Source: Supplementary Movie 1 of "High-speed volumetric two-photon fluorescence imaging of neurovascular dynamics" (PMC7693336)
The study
The authors image blood vessels through a cranial window over the left visual cortex of awake, head-fixed mice, using a two-photon microscope that switches between a standard Gaussian focus (about 3 µm deep) and an axially elongated Bessel focus (about 67 µm deep).

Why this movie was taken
It is part of the structural comparison of the two foci. Blood plasma carries injected dextran-conjugated Texas Red; blood cells are unlabelled. The mouse is probably the GFP-glia animal of the structural figure (not certain); the movie is described as vasculature only. One field, 1.4 × 1.4 mm, is shown in successive sections: single Gaussian planes at different depths (label in µm, a depth series, not time); the Gaussian stack colour-coded by depth; a 100-frame Bessel average of the same 110 µm-thick volume; then single Bessel frames at 15 Hz (label in s, to 6.6 s), each a projection through depth. Greyscale is linear, normalised. Inset: enlargement of the white box. Scale bar 200 µm.

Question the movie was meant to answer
How does the same vessel network appear with each focus, and what vessel detail is visible in each?

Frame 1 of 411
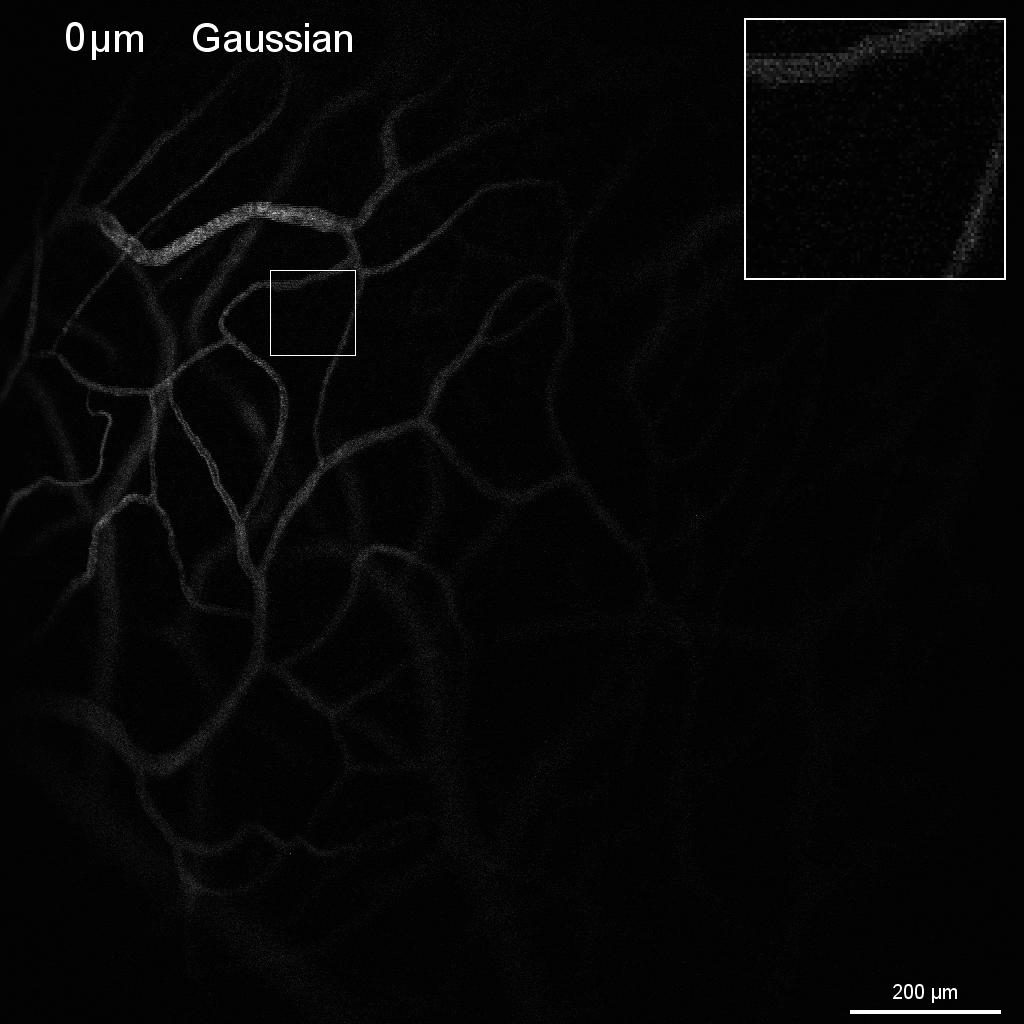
The vessels at the brain surface of an awake mouse carry blood over and into the visual cortex. In this circulation, pial arteries feed penetrating arterioles, capillaries exchange oxygen and nutrients with the tissue, and venules drain back to surface veins. Texas Red-dextran is dissolved in the plasma and is too large to cross intact cortical endothelium readily, so it outlines each lumen, while unlabelled blood cells displace it and appear dark.

At this shallowest plane, a sparse network of vessels roughly 10–25 µm wide branches and rejoins into closed loops, an arrangement that gives blood alternative routes around a blockage. This network is probably meningeal, either pial or dural. Wider, fainter trunks passing beneath it are probably larger pial vessels lying mostly below the thin focus. The fading across the opposite side of the field probably means that the curved or tilted brain surface leaves the plane there, not that perfusion is poor. In the inset, two plasma-filled segments border a dark gap with no resolved capillary and no obvious dye leak.

A single plane cannot show flow or separate arteries from veins. The depth series will test how these pieces connect, and the Bessel focus whether they can be captured together fast enough to follow blood.

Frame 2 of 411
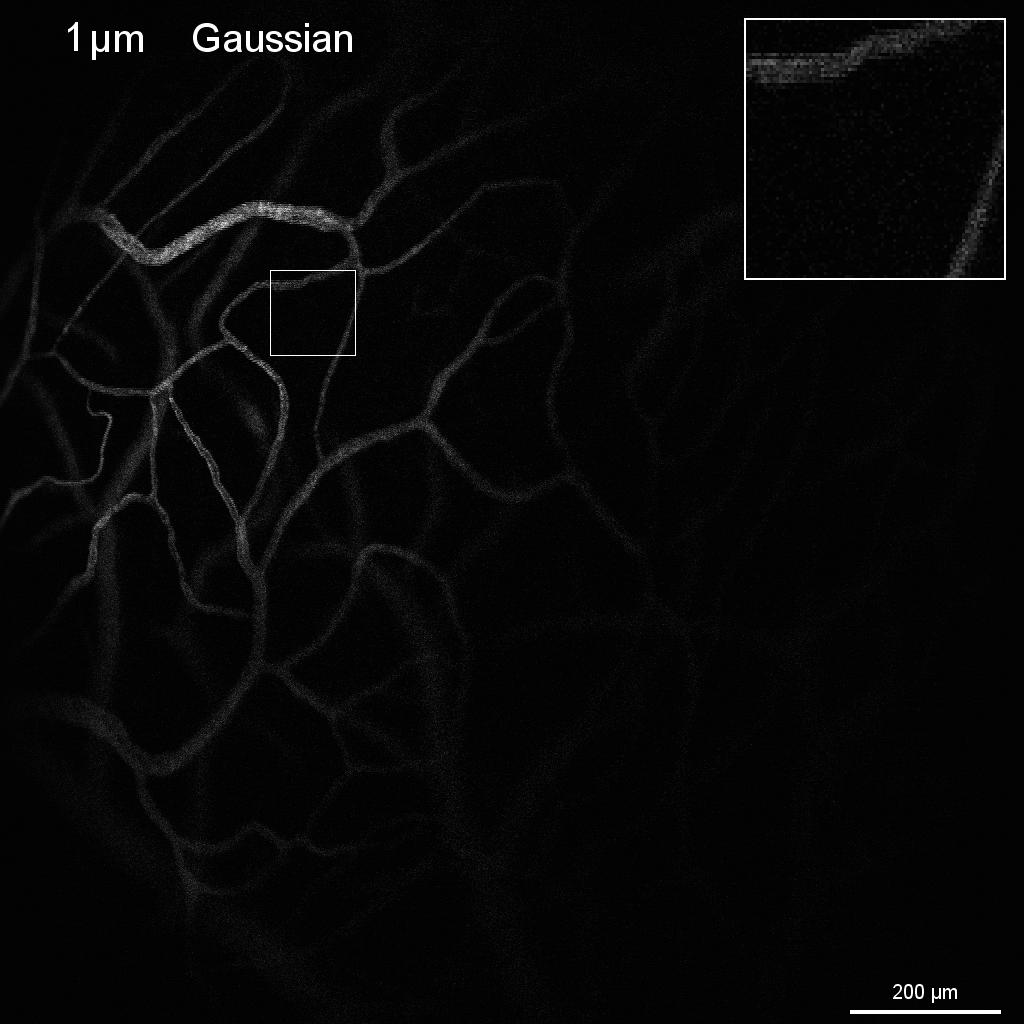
The same vessels still carry plasma at this plane, and none has clearly appeared, ended or changed calibre. That fits their anatomy: most of these lumens are 10–25 µm across, so moving the roughly 3 µm-thick focus down by 1 µm samples nearly the same slice of each plasma column. The main difference is that the widest superficial vessel gains about 10–30% in plasma signal along its length, as expected if the focus is sinking from its upper wall toward its middle. The branch points and closed loops persist, as do the two segments bordering the empty tissue in the inset, where no capillary has come into focus. The wide trunks beneath remain faint and soft-edged, consistent with lumens centred well below this plane.

That vessel looks streaky, with ragged walls along part of its length. Passing blood cells could displace dye between scan lines, and slight brain movement in the awake mouse could roughen the edges, but scanning noise could do both. These small differences therefore do not show flow, dilation or constriction.

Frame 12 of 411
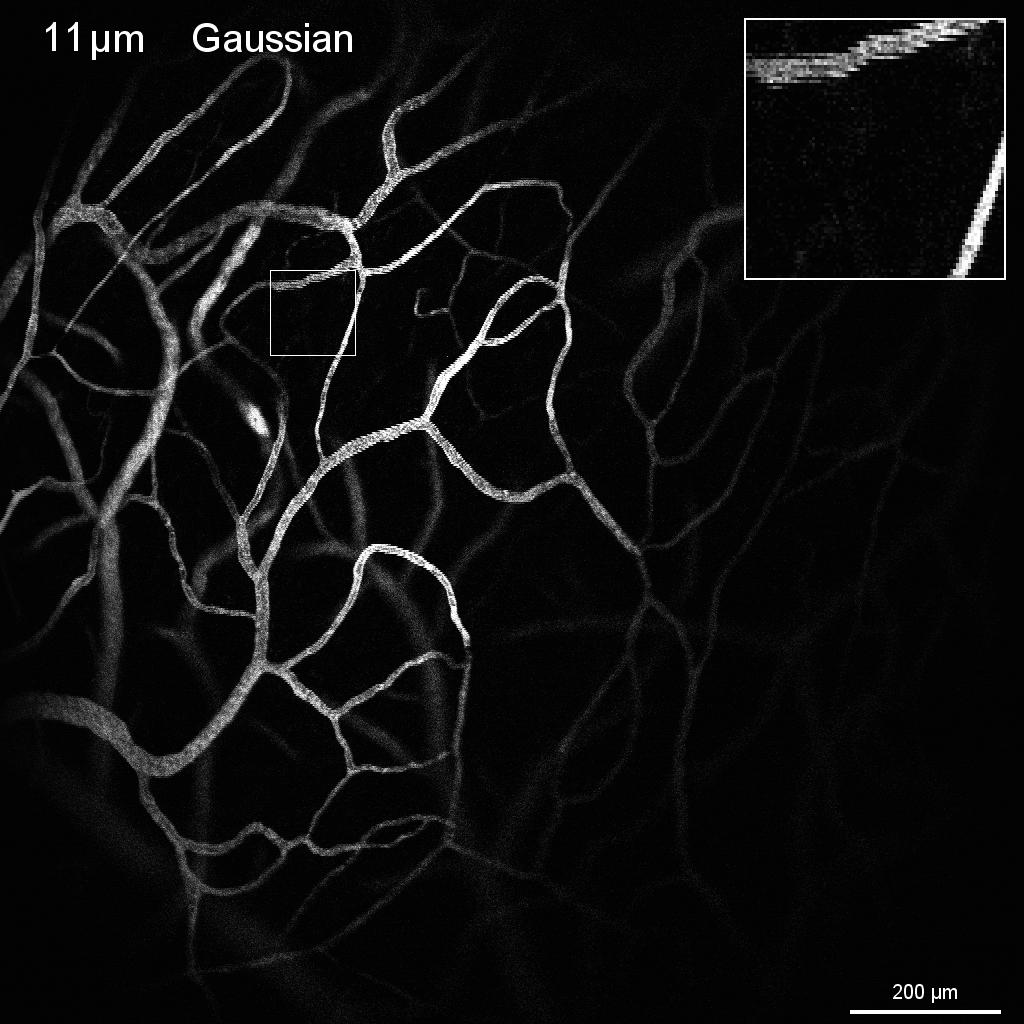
The section sinks through the uppermost vessel layer and into a second one, so these changes are anatomy met with depth rather than blood volume changing with time. The widest superficial vessel first brightens as the focus reaches its middle, at about 5 µm, and by 11 µm has lost roughly half of that plasma signal along its length; some small loops beside it fade too. Farther out, the rest of the mesh grows several times brighter, so this layer lies deeper there. Trunks running beneath the mesh sharpen, and one short stretch becomes very bright, probably where a deeper trunk arches up into the focus. The mesh crossing over these trunks fits meningeal vessels above pial ones, though dural and pial vessels remain unseparated.

On the opposite side, branches and loops emerge progressively, supporting the earlier idea that the surface slopes away there and that those vessels are perfused. Thin, winding twigs near the inset region also sharpen; they are probably capillary-sized. In the inset, both bordering segments brighten strongly, while the gap still shows no clear capillary.

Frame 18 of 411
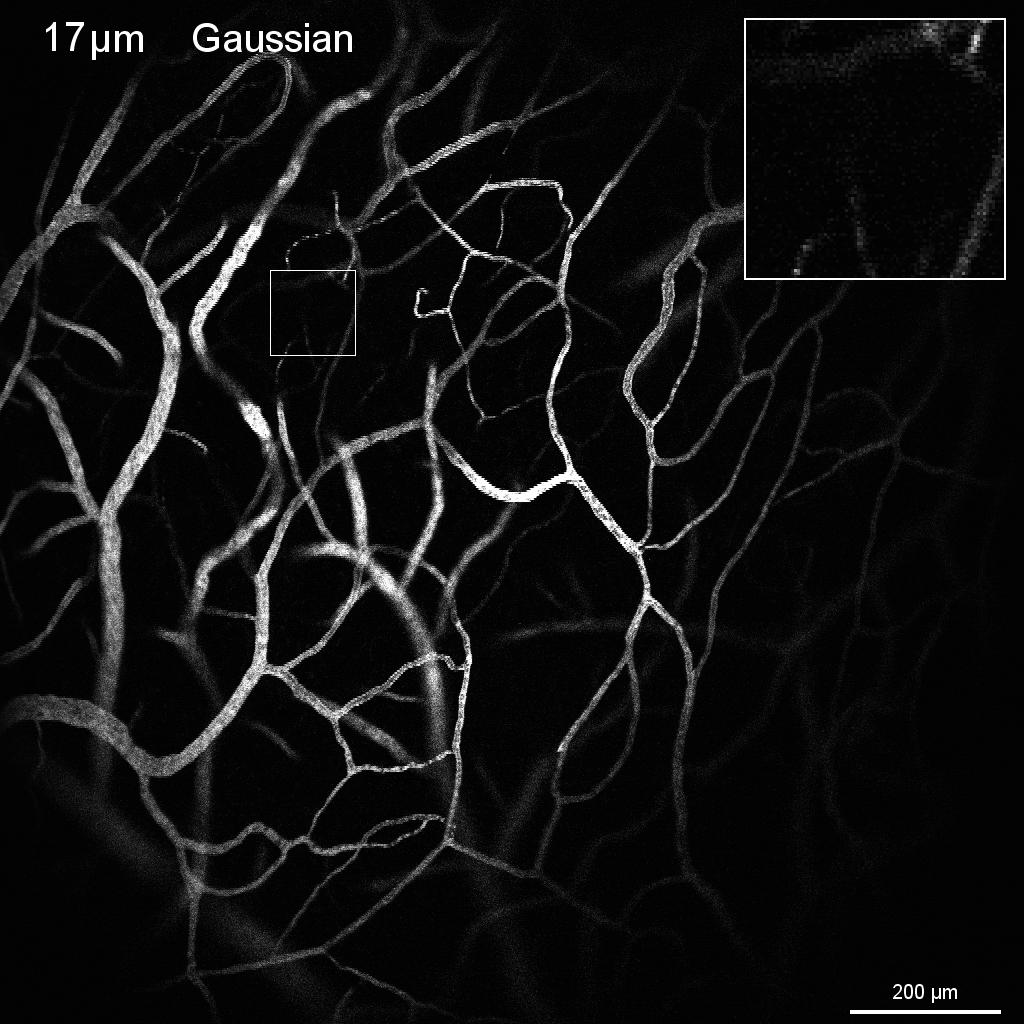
The focus moves out of the upper mesh on one side and into the vessels beneath it, while still cutting through that mesh farther across the field. The mesh therefore slopes with the surface: plasma signal shifts outward along connected vessels, with the small oval loop dimming as the branches beyond it brighten. The arched mesh vessel fades at its crest from about 15 µm while the trunk crossing beneath it sharpens, showing two overlapping lumens rather than a junction. The short bright stretch now joins a continuous trunk, supporting the idea that it was that vessel's high point.

Fine, winding twigs become sharper and look dashed, probably because blood cells nearly fill such narrow lumens and interrupt the plasma, though scan noise contributes. In the inset, both bordering segments fade and faint threads about 5 µm wide enter the gap, so the tissue there is not empty of capillaries; they lay below the earlier planes. These are depth differences, not changes in perfusion.

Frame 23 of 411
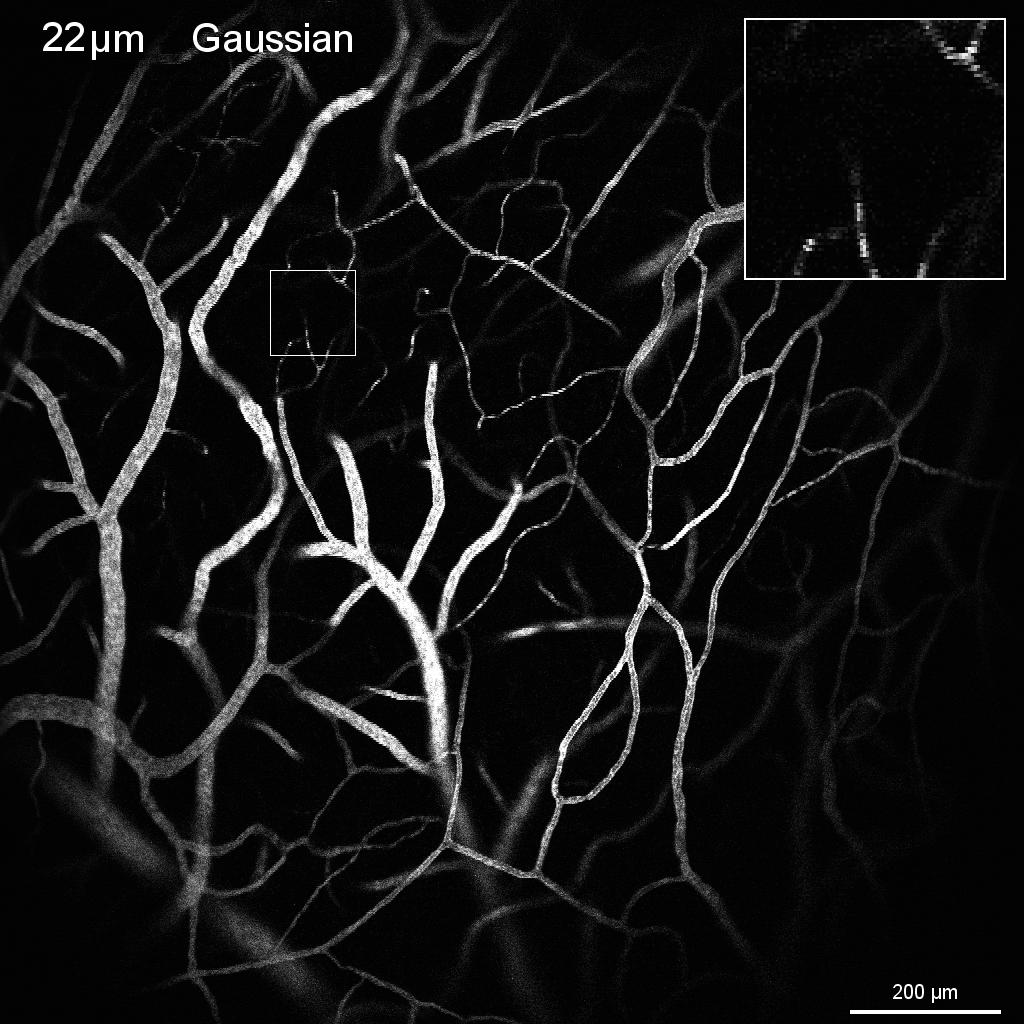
The thin focus now cuts lengthwise through a vessel tree beneath the upper mesh. Several branches, each about 15–20 µm wide, converge on a trunk roughly 30 µm across, whose plasma sharpens first near the branch points and then farther along. The trunk's far end still blurs toward wider, deeper vessels, so it probably slopes down to meet them. This is a typical pial pattern, either venules converging on a vein or an artery dividing; without flow direction the two look alike.

The branch tips end bluntly and stay in place as the focus descends, so those vessels probably turn steeply there, perhaps into the cortex as penetrating vessels. Deeper planes can test this. The mesh crossing over the trunk fades, while its elongated loops farther out sharpen, supporting the sloping surface.

Dashed, winding capillaries lengthen into continuous paths between larger vessels. In the inset, a small fork and two threads sharpen at the edges, but the centre still shows no capillary.

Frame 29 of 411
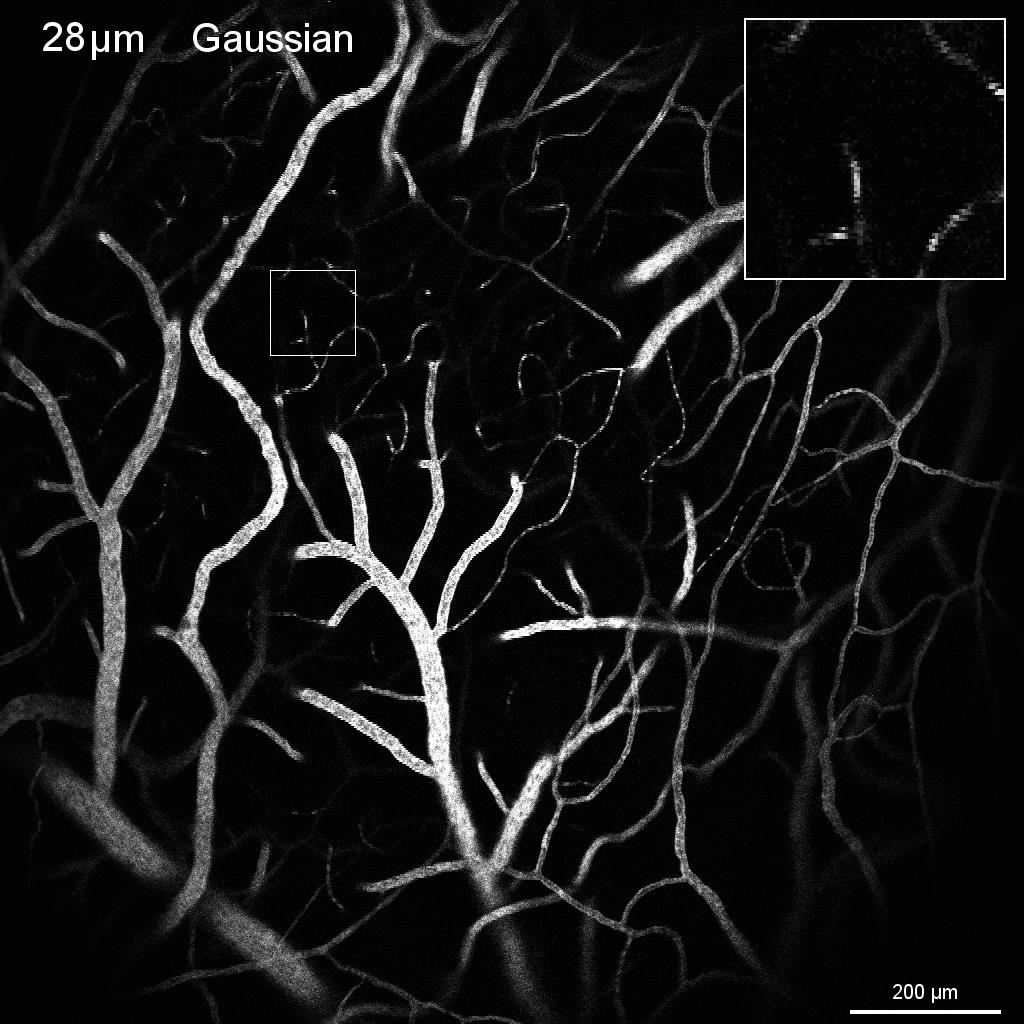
The pial tree now proves to be one arm of a larger drainage or supply route. Its trunk sharpens farther along, confirming the downward slope, and by 28 µm it meets a second trunk in a V that leads toward a still deeper, blurred vessel. The mesh loop lying over this junction dims, so it belongs to a separate, shallower layer. Farther out, two paired trunks come into focus as the mesh above them fades; the upper one is already about 22 µm across in this plane.

The tree's blunt tips barely move over another 6 µm, which strengthens the idea that they turn steeply, probably into cortex. A dashed capillary reaches the base of one branch and seems to connect with that branch's tip. In mouse cortex, capillaries joining venules directly outnumber those leaving arterioles directly by about three to one [PMC6636997], so this tree may be venous, but flow direction is still needed.

Elsewhere capillaries appear as short, winding pieces crossing the thin focus. In the inset, the threads shift along their paths and the centre remains without a resolved capillary.

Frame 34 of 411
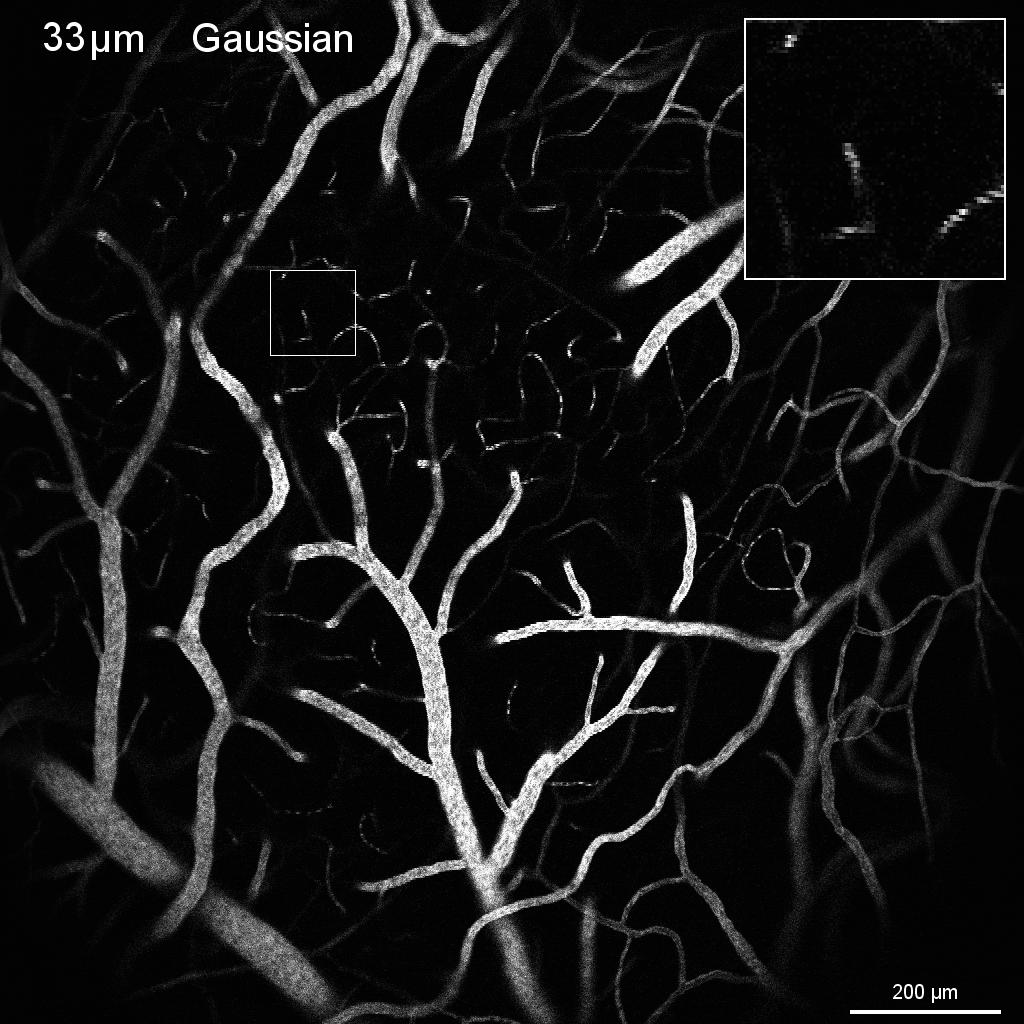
The focus now leaves the upper side of the pial tree and enters the capillary bed that it serves. Along one branch the mid-length plasma dims while the blunt tip stays bright, so the vessel arches and then dives; this strengthens the case that these tips are penetrating vessels. Dashed capillaries now appear around several tips and seem to meet some of them. That fits venules collecting blood, though arterioles can look similar.

The mesh over the V-junction fades almost completely as the V's second arm sharpens with its side branches, confirming two layers. A winding vessel about 15–20 µm wide, earlier seen in pieces, becomes continuous: it passes over the tree's trunk and joins a branching vessel on the far side. Pial arterioles commonly cross over veins in mouse cortex, so it may be an arteriole, but flow direction is untested.

In the inset, the threads shift along their paths and one fades, while most of the central tissue remains without a resolved capillary.

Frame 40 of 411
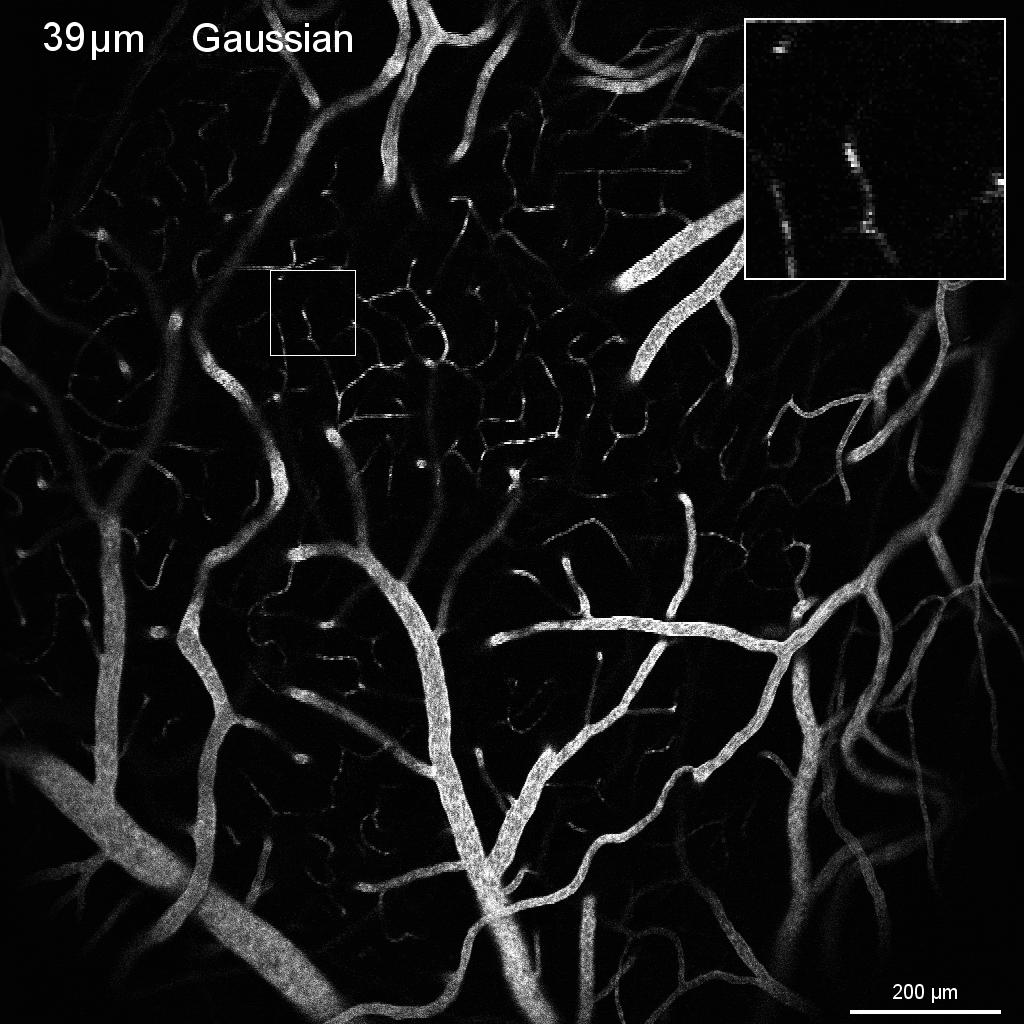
The focus now drops below most of the pial tree's finer branches, and their tips prove to be vessels turning down toward the cortex. As each branch dims along its length, its tip persists in place as a compact bright spot, as expected of a plasma column cut across. Several other branches leave similar spots, so penetrating vessels are spaced across the field. Capillaries between them lengthen into continuous, branching paths, and one appears to reach a tip, which favours venules without proving it.

The deeper trunk at the side sharpens and divides into both the winding vessel and a straighter branch. The straighter branch crosses over the V's second arm, just as its winding sibling crosses the tree's trunk. Two crossings from one parent strengthen the idea of an arterial system above a venous one, though flow direction is still untested.

In the inset, a thread lengthens into a winding capillary through the lower centre; that tissue is supplied, just deeper than the earlier planes showed.

